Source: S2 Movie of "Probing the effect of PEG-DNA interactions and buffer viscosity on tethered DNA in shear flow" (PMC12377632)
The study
The authors combine single-molecule experiments on surface-tethered DNA with Brownian dynamics simulations, to ask how the crowding agent polyethylene glycol (PEG) and buffer viscosity affect DNA in flow.

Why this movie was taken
It illustrates the basic assay, in vitro with no cells. One 48.5-kb bacteriophage lambda DNA (contour length 16.49 µm) is fixed by one end to the glass of a microfluidic channel. The free end carries a quantum dot, the only fluorescent label; the DNA itself is not stained. TIRF microscopy, EMCCD camera, 100 ms exposure. Single panel, 3.20 × 17.12 µm (40 × 214 pixels, about 0.08 µm per pixel). Recording begins without flow, when the average dot position is taken as the tether point; buffer flow (50 µL/min in the assay) is then switched on, directed from bottom to top. Playback is 8 times real time; no clock is printed, and about half of the file's frames are repeats. The caption does not say whether PEG-containing buffer is used in this clip.

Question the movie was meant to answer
Where is the labelled free DNA end, and how does its position vary, without and with buffer flow?

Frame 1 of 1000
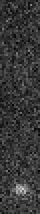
A single lambda DNA molecule, anchored to glass by one end, probably sits here as a relaxed random coil, with its quantum-dot-labelled free end wandering around the tether. The dot is the only part we see; the rest of the chain is unstained, so its shape has to be inferred. DNA is stiff over roughly 50 nm but flexible over its 16.49 µm contour, so thermal motion crumples it. Ideal-chain statistics put the ends of such a coil only about 1.3 µm apart. Stretching it costs entropy, and it recoils like a spring. Buffer flow will set viscous drag against that spring. Near the wall the fluid moves faster with height, so segments that fluctuate away from the glass are pulled harder, which is how shear both extends a tethered chain and keeps it fluctuating. PEG crowding and viscosity could shift this balance.

Here the dot lies near the upstream end of the field, with about 15 µm empty downstream, as expected before flow begins. Its fuzzy spot, nearly 1 µm wide, probably includes end motion during the 100 ms exposure, although diffraction and defocus also broaden it. Its visibility in TIRF puts the end close to the glass. One frame cannot locate the tether; that needs the average over many no-flow positions.

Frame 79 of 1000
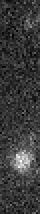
The DNA is still behaving as a relaxed coil, its free end driven by thermal motion and pulled back by chain entropy. The labelled end reverses along the channel many times, ranging from about 0.5 µm upstream of its first position (near frame 23) to about 2.9 µm downstream of it (frame 69); it now lies 2.3 µm downstream. It also roams over about 2 µm across the strip. These reversals argue against flow-driven stretching. Positions scatter by about 0.9 µm along the channel, a little more than the 0.74 µm an ideal coil predicts per axis, partly because their average moves about 0.9 µm downstream around frame 48. A coil should forget its position far sooner, so stage drift, weak residual flow or a changed contact with the glass are possible causes, all guesses. The first frame probably caught an upstream excursion.

The dot swings from bright and compact to faint and spread out, then bright but broad. The end is probably also moving away from the glass, out of the thin evanescent field and focus, although blinking may contribute. The faint spot about 11 µm farther downstream is probably a stray quantum dot, since the main dot remains visible.

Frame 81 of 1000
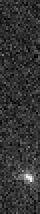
The DNA's free end has recoiled from its far downstream excursion, as expected of a slack coil whose entropy pulls it back toward the tether. The quantum dot moves about 1.4 µm upstream and 0.5 µm sideways, landing close to the running average position noted earlier. This return against the coming flow direction supports thermal motion rather than stretching.

The move is complete within one image step, and the next frame shows the same position, probably as a repeat. If a step is about one exposure, that fits known relaxation of lambda coils in watery buffer, roughly a tenth of a second, so successive positions would be only weakly correlated. PEG or higher viscosity would slow this.

The spot also tightens from over 1 µm to about half that, with a faint sideways smear, so the end probably sits nearer the glass and moved less during the exposure. The faint downstream spot is gone, consistent with a stray dot drifting away or blinking.

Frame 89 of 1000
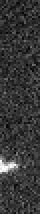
The DNA is still a slack coil, and its free end now makes a large excursion across the channel. The quantum dot moves about 1 µm sideways and 0.6 µm downstream, then almost 1 µm upstream, and next goes farther the same way to the edge of the strip while returning downstream, about 1.2 µm in two steps. Steady flow would pull the end mainly along the channel. Sideways steps this large, along with an upstream one, fit thermal wandering of a chain free to move in every direction, and suit a coil with ends typically 1.3 µm apart.

The dot is broad and dim at the upstream point and dimmer still when it first reaches the edge, so the end is probably farther from the glass. It then brightens into a streak over 1 µm long across the channel, probably because the end sweeps sideways near the glass within one exposure. A second, stray dot could also contribute, and the strip's edge cuts off the signal, so the full excursion cannot be measured.

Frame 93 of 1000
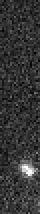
The slack coil pulls its free end back from the sideways excursion, and thermal motion then carries it past the middle of the strip. The quantum dot moves roughly 1.2 µm inward from the edge, then another 0.5 µm the same way, drifting only about 0.4 µm upstream overall. If the tether lies near the midline, which is a guess, the first step is mostly entropic recoil and the second a random overshoot. The reversal across the channel, with a slight drift against the coming flow, still shows no sign of drag aligning the chain.

The spot is broad and dim midway, then bright and oblique, nearly 1 µm long. The end probably rises in the evanescent field and comes back toward the glass, still moving obliquely during the exposure; blinking could also contribute. Only one dot remains, so a second dot stuck to the glass is an unlikely cause of the earlier streak, though a drifting one could have left.

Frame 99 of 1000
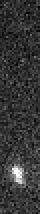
The relaxed coil draws its free end back toward the middle of the strip while the end probably spends longer than before away from the glass. The quantum dot moves about 0.9 µm sideways and 0.5 µm downstream, then reverses about 1.1 µm upstream, and ends roughly 0.35 µm upstream of where it began. That reversal still points to thermal wandering and entropic recoil rather than sustained drag.

The dot is faint and broad at both intermediate positions, then bright again. Blinking alone would dim it without spreading it, so height and motion probably both contribute. TIRF light typically fades over 100-200 nm, whereas a coil this size can carry its end several hundred nanometres above the wall, so such fading should be common.

The bright spot is now stretched about 1.4 µm, mostly along the channel. Earlier smears ran across it or obliquely, suggesting that the end moves in all in-plane directions, with no axis yet imposed by flow.

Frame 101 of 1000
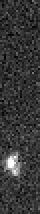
The slack DNA coil lets its free end wander about 0.9 µm downstream and 0.5 µm sideways, in a single image step with no further change in the next frame. This move points along the coming flow, but thermal motion explains it well enough. If positions scatter by about 0.7 µm along the channel and are nearly independent from image to image, steps of about 1 µm should be routine. Shear-driven stretching should instead hold the end downstream, probably several micrometres from the tether, and only later positions can test that.

The dot now has a bright core with a dimmer tail reaching back toward its previous position. The end probably spent most of the exposure at the core and less time in the tail, or was higher in the evanescent field there. One exposure cannot show the order of those positions. The strong core suggests that the end is still close to the glass.

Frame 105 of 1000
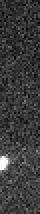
The DNA is still a slack coil, and its free end doubles back along the channel while ranging widely across it. The quantum dot falls back about 0.9 µm upstream and 0.35 µm sideways, then moves about 0.8 µm downstream and 0.9 µm the other way, to the strip's edge. It ends almost level with where it began along the channel, so the downstream step in the previous note was not the start of stretching. Drag would have held the end downstream.

At the upstream position, the dot has a bright core with a dimmer oblique lobe pointing toward its next position. The core overlaps the earlier tail, suggesting the end revisited the same region in successive exposures; the order of movement within each remains unknown. At the edge the dot is bright again, so the end is probably near the glass. Because the edge cuts off the spot, the sideways distance is a minimum, and such clipping would bias a tether estimate inward.

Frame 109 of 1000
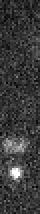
The slack DNA coil reels its free end back from the sideways excursion, as chain entropy would. The quantum dot moves about 0.65 µm inward and 0.3 µm upstream, then about 0.45 µm inward and 0.5 µm upstream. Both steps run against the coming flow, so drag is still not holding the end, and the dot stays bright and compact, probably close to the glass throughout.

A dim patch about 2 µm wide now appears roughly 2 µm downstream, with an even fainter glow about 10 µm downstream at the strip's edge. These are probably unattached quantum dots in solution. A free particle of that size should diffuse about 2 µm in water during one exposure, and defocus would spread it further. The patch is wider across the channel than along it, so it gives no sign of strong flow. The labelled end could have visited both places within one exposure, but the sharp spot's continuous path makes it the likelier tethered dot.

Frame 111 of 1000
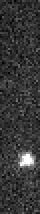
The DNA still behaves as a slack coil, its free end wandering rather than being carried away. The quantum dot moves about 1 µm downstream and 0.9 µm sideways, probably in one image step. The sideways part continues the recent inward motion and carries the end past the middle of the strip, so simple recoil is no longer a sufficient explanation if the tether lies near the midline; a random overshoot is likely. The downstream part roughly undoes the previous upstream drift, and a step this size still fits nearly independent samples of the coil, so it is not evidence that flow has begun.

The spot stays bright, with a small lobe facing its previous position, so the end is probably close to the glass and moved somewhat during the exposure. The dim downstream patch and the fainter glow are both gone, consistent with unattached dots diffusing away, though an end visiting several places within the earlier exposure remains possible.

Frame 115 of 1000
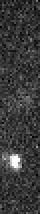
The DNA remains a slack coil, and its free end again goes out and comes back. The quantum dot moves about 0.75 µm downstream with little net sideways shift, then falls back about 0.9 µm upstream and 1 µm across the channel, back past the middle of the strip. It finishes slightly upstream of where it began, so drag is still not holding the end.

At the downstream position the spot spreads about 1.5 µm across the channel, with two bright cores roughly 0.8 µm apart. The end probably lingered at both within one exposure, covering a distance similar to the coil's own scatter. Exposures this long relative to chain relaxation partly average out the motion, so spot centres would understate the true fluctuations.

The dot is now compact, with a dim patch about 0.9 µm to its side, either a brief or higher visit by the end or a stray dot. The faint glow about 5 µm downstream is more likely an unattached dot.

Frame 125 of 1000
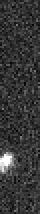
The slack coil carries its free end up and down as well as sideways, with almost no net progress along the channel. The quantum dot first falls about 0.6 µm upstream and nearly disappears into a faint, broad patch. It is bright again about 0.7 µm downstream and 0.5 µm to the side, so the end probably left the evanescent field and returned, although blinking could have deepened the fade. It then moves back across the channel by about 0.8 µm and a further 0.4 µm or more, until the strip's edge cuts it off.

The sideways range, at least 1.2 µm, exceeds the roughly 0.7 µm range along the channel, the opposite of what drag along the channel would impose. Smears across the channel and then obliquely also show no flow axis. The end seems to be back at the edge it reached around frame 105, so the tether may lie off the midline toward that side.

Diffuse glows about 6-10 µm downstream come and go, probably from unattached dots.

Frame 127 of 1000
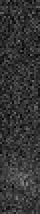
The DNA's free end has probably swung back from the strip's edge and risen away from the glass, still as part of a slack coil. The bright quantum dot is lost within one image step, leaving only a very faint patch nearly 2 µm wide, centred about 1.4 µm inward and 1.3 µm upstream. If this is the labelled end, the roughly 2 µm jump is large but possible for a coil with about 0.7 µm scatter per axis, and its upstream part again argues against drag.

The patch's breadth suggests a high, defocused and moving end. Alternatively, the dot blinked off and the glow is an unattached dot, so this position is weak evidence; only the dot's return can show that the tether did not break. For an ideal chain, height and in-plane position fluctuate independently, so losing such dim frames should thin the no-flow average without shifting the tether estimate much.

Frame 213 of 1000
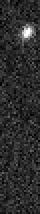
Flow-driven stretching begins in this interval, with viscous drag pulling the slack coil out along the channel. The labelled end returns from its fade and still wanders near the tether until about frame 149. It then moves from about 1 to 7.7 µm away within seven image steps (frames 151-165, roughly 10 µm/s if each image is one exposure), hovers mostly at 7-8 µm until about frame 187 apart from a brief reach to 10 µm, climbs to about 12.7 µm, and settles back to about 11.1 µm, 67% of the contour length. The pause may mean that flow built up in stages or that part of the chain was looped or held on the glass; the unlabelled chain cannot tell us.

Near the farthest reach the dot is dim and broad, and it turns bright and compact as the extension shortens. The end was probably high, in faster fluid, and then sank toward the wall. The paper's own simulation animation, though started from an upright chain, likewise shows a longer chain while its end is high and a shorter one once it lies low.

The end's staying in the field and backing up against the flow argue that the tether held, settling the doubt about frame 127. Extra spots during the rise, including one back near the tether, are more likely stray dots, since the main dot keeps its place.

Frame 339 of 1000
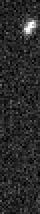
The DNA approaches a balance between shear drag and chain tension, but only after one abrupt recoil. The labelled end holds mostly 11-12 µm from the estimated tether until frame 231, drops 1.8 µm in a single image step, and bottoms at about 8.9 µm (54% of contour length). It then creeps back over about 15 images, roughly 1.5 s at one exposure each, and afterwards fluctuates around 11.3 µm. The return confirms sustained flow and an intact tether.

So slow a recovery does not look like an ordinary thermal retraction, because a chain this tense should relax within about an image step. A brief dip in flow, or a segment that stuck to the glass and came free, are the likelier guesses. In other tethered-DNA work, recoils arise when the chain falls into slower fluid near the wall, but the height of the chain is not seen here.

After the recovery the end scatters about 0.45 µm along the channel and 0.25-0.3 µm across it, much less than the coil did, as expected when tension pulls the end toward the flow axis. That axis leans about 4° from the strip. The dot is often bright at full reach, so far extension does not by itself mean a raised end. Two-lobed spots probably record motion within one exposure.

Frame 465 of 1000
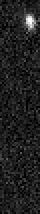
The DNA stays in its flow-stretched state, with steady drag holding the free end near 69% of the contour length (mean about 11.4 µm) while thermal motion keeps shaking it. The quantum dot ranges over about 2 µm along the channel, from 10.3 to 12.2 µm, with no recoil as deep or as lasting as the one after frame 231. It finishes about 0.4 µm farther downstream than before, well within that range, so this is not further extension.

The end scatters by about 0.4 µm along the channel but only 0.3 µm across it. A simple estimate for DNA pulled to 70% by its end (tension near 0.3 pN) gives the opposite order, roughly 0.4 µm across the pull and 0.2 µm along it. Exposure averaging should shrink both, so it cannot explain the larger along-channel value. Shear probably adds to it, as height changes alter the drag, although drag acts along the whole chain and the estimate is crude. Positions hardly predict the next image, so these are fast fluctuations rather than slow cycles.

The end fades in a few images at both ordinary and far extension, so brightness and extension are not linked.

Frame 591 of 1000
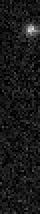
The DNA remains at a drag-tension balance, its free end fluctuating without lasting extension or recoil. The quantum dot shuttles between about 10.3 and 12.0 µm from the tether, around a mean of 11.3 µm, and ends about 0.7 µm upstream of where it began only because it started near the top of its range. That return does not indicate weakening flow.

The scatter is about 0.4 µm along the channel and 0.3 µm across it, the same as before. The along-channel value again exceeds the simple 0.2 µm tension estimate while the sideways value falls below 0.4 µm, consistent with a shear contribution but not proof of one.

The average spot is slightly longer along the channel than across it, about 0.9 against 0.7 µm, so the end probably moves more in that direction within each exposure too. A stretched chain is a stiffer spring and should relax faster than the coil, so exposure averaging probably hides some fluctuation. The dot is bright at retracted and extended positions alike and only rarely dim, further separating height from extension.

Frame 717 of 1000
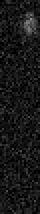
The DNA remains at its drag-tension balance, with the free end still near 11.4 µm, while the quantum dot on it grows steadily dimmer. Its typical peak brightness falls to roughly 60% of the previous interval's, and it almost disappears for two images around frame 667 before returning at its usual extension. The stretch does not change with the dimming, so chain tension and flow are probably unaffected.

Positions are forgotten from one image to the next, whereas this dimming lasts for tens of images, so the chain's ordinary height fluctuations cannot explain it alone. The average spot is no wider, which makes gross defocus less likely. A slow loss of dot emission, a change in the evanescent illumination, or a lasting rise of the end are left; the brief disappearance may be blinking.

The end scatters by roughly 0.3-0.4 µm along the channel and 0.25 µm across it, as before. Retractions are brief and shallow, within about 1 µm of the mean, and the end finishes about 0.5 µm downstream of where it began. The excess over simple tension along the channel therefore does not depend on one event.

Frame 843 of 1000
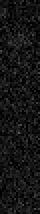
The stretched DNA stays at its drag-tension balance while the labelled end keeps fading and at last nearly vanishes. Wherever it can be seen, the end remains about 11.4 µm out, with excursions of about 1 µm either way, so the fading is not accompanied by a change in flow or extension. By the end the dot's typical brightness is about a third of its steady-flow peak, and about a third of the images in this interval are very dim.

The end scatters by about 0.4 µm along the channel and 0.2-0.25 µm across it in the brighter images. The along-channel scatter again exceeds the simple tension estimate without any dominant retraction, so a steady stream of small fluctuations, probably shear-assisted, fits better than occasional large recoils.

The dimming is slow, but single images still brighten sharply, so a slow change in emission or illumination is probably overlaid by height changes or blinking. The dot is lost at frame 839, faint at its usual extension at 841, and lost again now. A barely detectable glow, about 2 µm wide and 0.7 µm farther upstream, may be the end, high and moving. Bleaching, or tether failure with the dot swept away, would also darken the field; only its return near this extension would show that the tether held.

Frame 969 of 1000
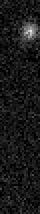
The tether has held: the labelled end is back within two images, faint but about 11.2 µm from the estimated tether (frame 847), so the DNA is still stretched to nearly 70% of its contour by drag balanced against chain tension. This rules out detachment and permanent bleaching as causes of the near-disappearance, leaving height above the glass, blinking or a reversible loss of brightness.

The quantum dot stays faint, dropping out now and then, until about frame 910, then brightens about threefold and remains mostly bright. If each distinct image is one exposure, this dim spell and recovery take seconds, whereas the end's position is already forgotten by the next image. Chain height should fluctuate about as fast, so the slow recovery is probably a change in dot emission, illumination or focus; a slightly wider spot as it brightens hints at some focus change.

Through all this the mean extension stays at 11.3 µm. The end scatters by about 0.4 µm along the channel and 0.25 µm across it, the same as when the dot was brighter. The along-channel value still exceeds the simple tension estimate and the sideways value still falls below it, so the case for a shear contribution is unchanged.

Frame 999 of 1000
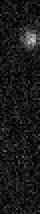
The stretched DNA stays at its drag-tension balance to the end of the clip, finishing with an ordinary brief recoil. The labelled end ranges between about 10.4 and 12.1 µm from the estimated tether, then drops about 1.1 µm in the last step to finish near 10.6 µm, some 0.65 µm upstream of where it began. Three images before the end, a compact bright core trails a dim tail over 1 µm long pointing upstream, so the end probably visited both places within one exposure.

The scatter is about 0.4 µm along the channel and 0.3 µm across it, with two retractions of similar depth, so the last one is nothing special. The dot also vanishes in one image (frame 977) and is back in the next. Fast fades like this fit height changes or blinking, and they ride on the slower change in brightness seen over the preceding seconds, so both kinds of cause are probably at work.

Overall, flow replaces coil scatter of about 0.6-0.8 µm per axis around the tether with a long extension and smaller fluctuations. The clip alone cannot reveal any effect of PEG.

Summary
A lambda DNA molecule anchored at one end acts as an entropic spring. Thermal motion crumples it into a coil, and shear drag extends it until chain tension balances the pull. Only the quantum dot on its free end is visible, so the chain's shape is inferred. No clock is printed; if each distinct image is one 100 ms exposure, a frame is worth about 0.05 s.

Until about frame 149 (about 7 s), the end wanders in all in-plane directions around the estimated tether. From about frame 151 it moves to nearly 8 µm within about 0.7 s, pauses for about a second, and climbs to about 12.7 µm by frame 209, dim and broad at the top. It settles near 11.5 µm, recoils abruptly to 8.9 µm at frames 233-235, and creeps back over about 1.5 s. From about frame 263 to the end (about 50 s), it fluctuates around 11.3 µm, nearly 70% of contour length, with no lasting change. The dot dims slowly from about frame 580, nearly vanishes around frame 843, and brightens again after about 910 at the same extension, so the tether held.

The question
Without flow, the labelled end lies around the tether, scattering about 0.8 µm along the channel (0.65 µm after a small shift of its average near frame 48) and about 0.6 µm across it, where the strip's edge clips some excursions. Ideal-coil statistics give 0.74 µm per axis. With steady flow, it lies about 11.3 µm downstream, scattering about 0.4 µm along the channel and 0.26-0.28 µm across it. The deepest recoil, to 8.9 µm, came before that steady state.

The movie answers clearly where the end lies and that flow extends the DNA and reduces its fluctuations. It answers only partly how large those fluctuations truly are: exposures blur motion, bright spots saturate, and height is not measured. It says nothing about PEG or the hidden chain.

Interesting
1. Under steady flow the end scatters more along the channel than across it, in every part of the record. A simple end-pulled chain at this extension should do the opposite, about 0.2 µm along and 0.4 µm across. Shear may add fluctuations as segments change height. Confidence is high for the order and low for the cause. Compare flow rates with a force-only control, such as an end pulled by tweezers at the same extension.

2. Stretching is staged and interrupted: a pause at 7-8 µm, an overshoot while the dot is dim, and one abrupt recoil with a slow return. Steady-flow positions are nearly independent from image to image, so the slow return is not ordinary relaxation. Uneven flow, brief sticking to the glass or a loop are guesses. Confidence is moderate for the sequence and low for causes. Track free beads to record the flow, and stain the chain in a parallel run.

3. Brightness changes on two timescales, within one image and over seconds, and neither follows extension. The fast part may be height or blinking; the slow part is more likely dot emission, illumination or focus, so fading alone should not be read as the end rising. Confidence is moderate. Compare surface-fixed dots in the same field, or measure height with astigmatic or multi-angle imaging. Smears within single exposures also show that 100 ms blurs the motion; repeat with 5-20 ms or stroboscopic light.

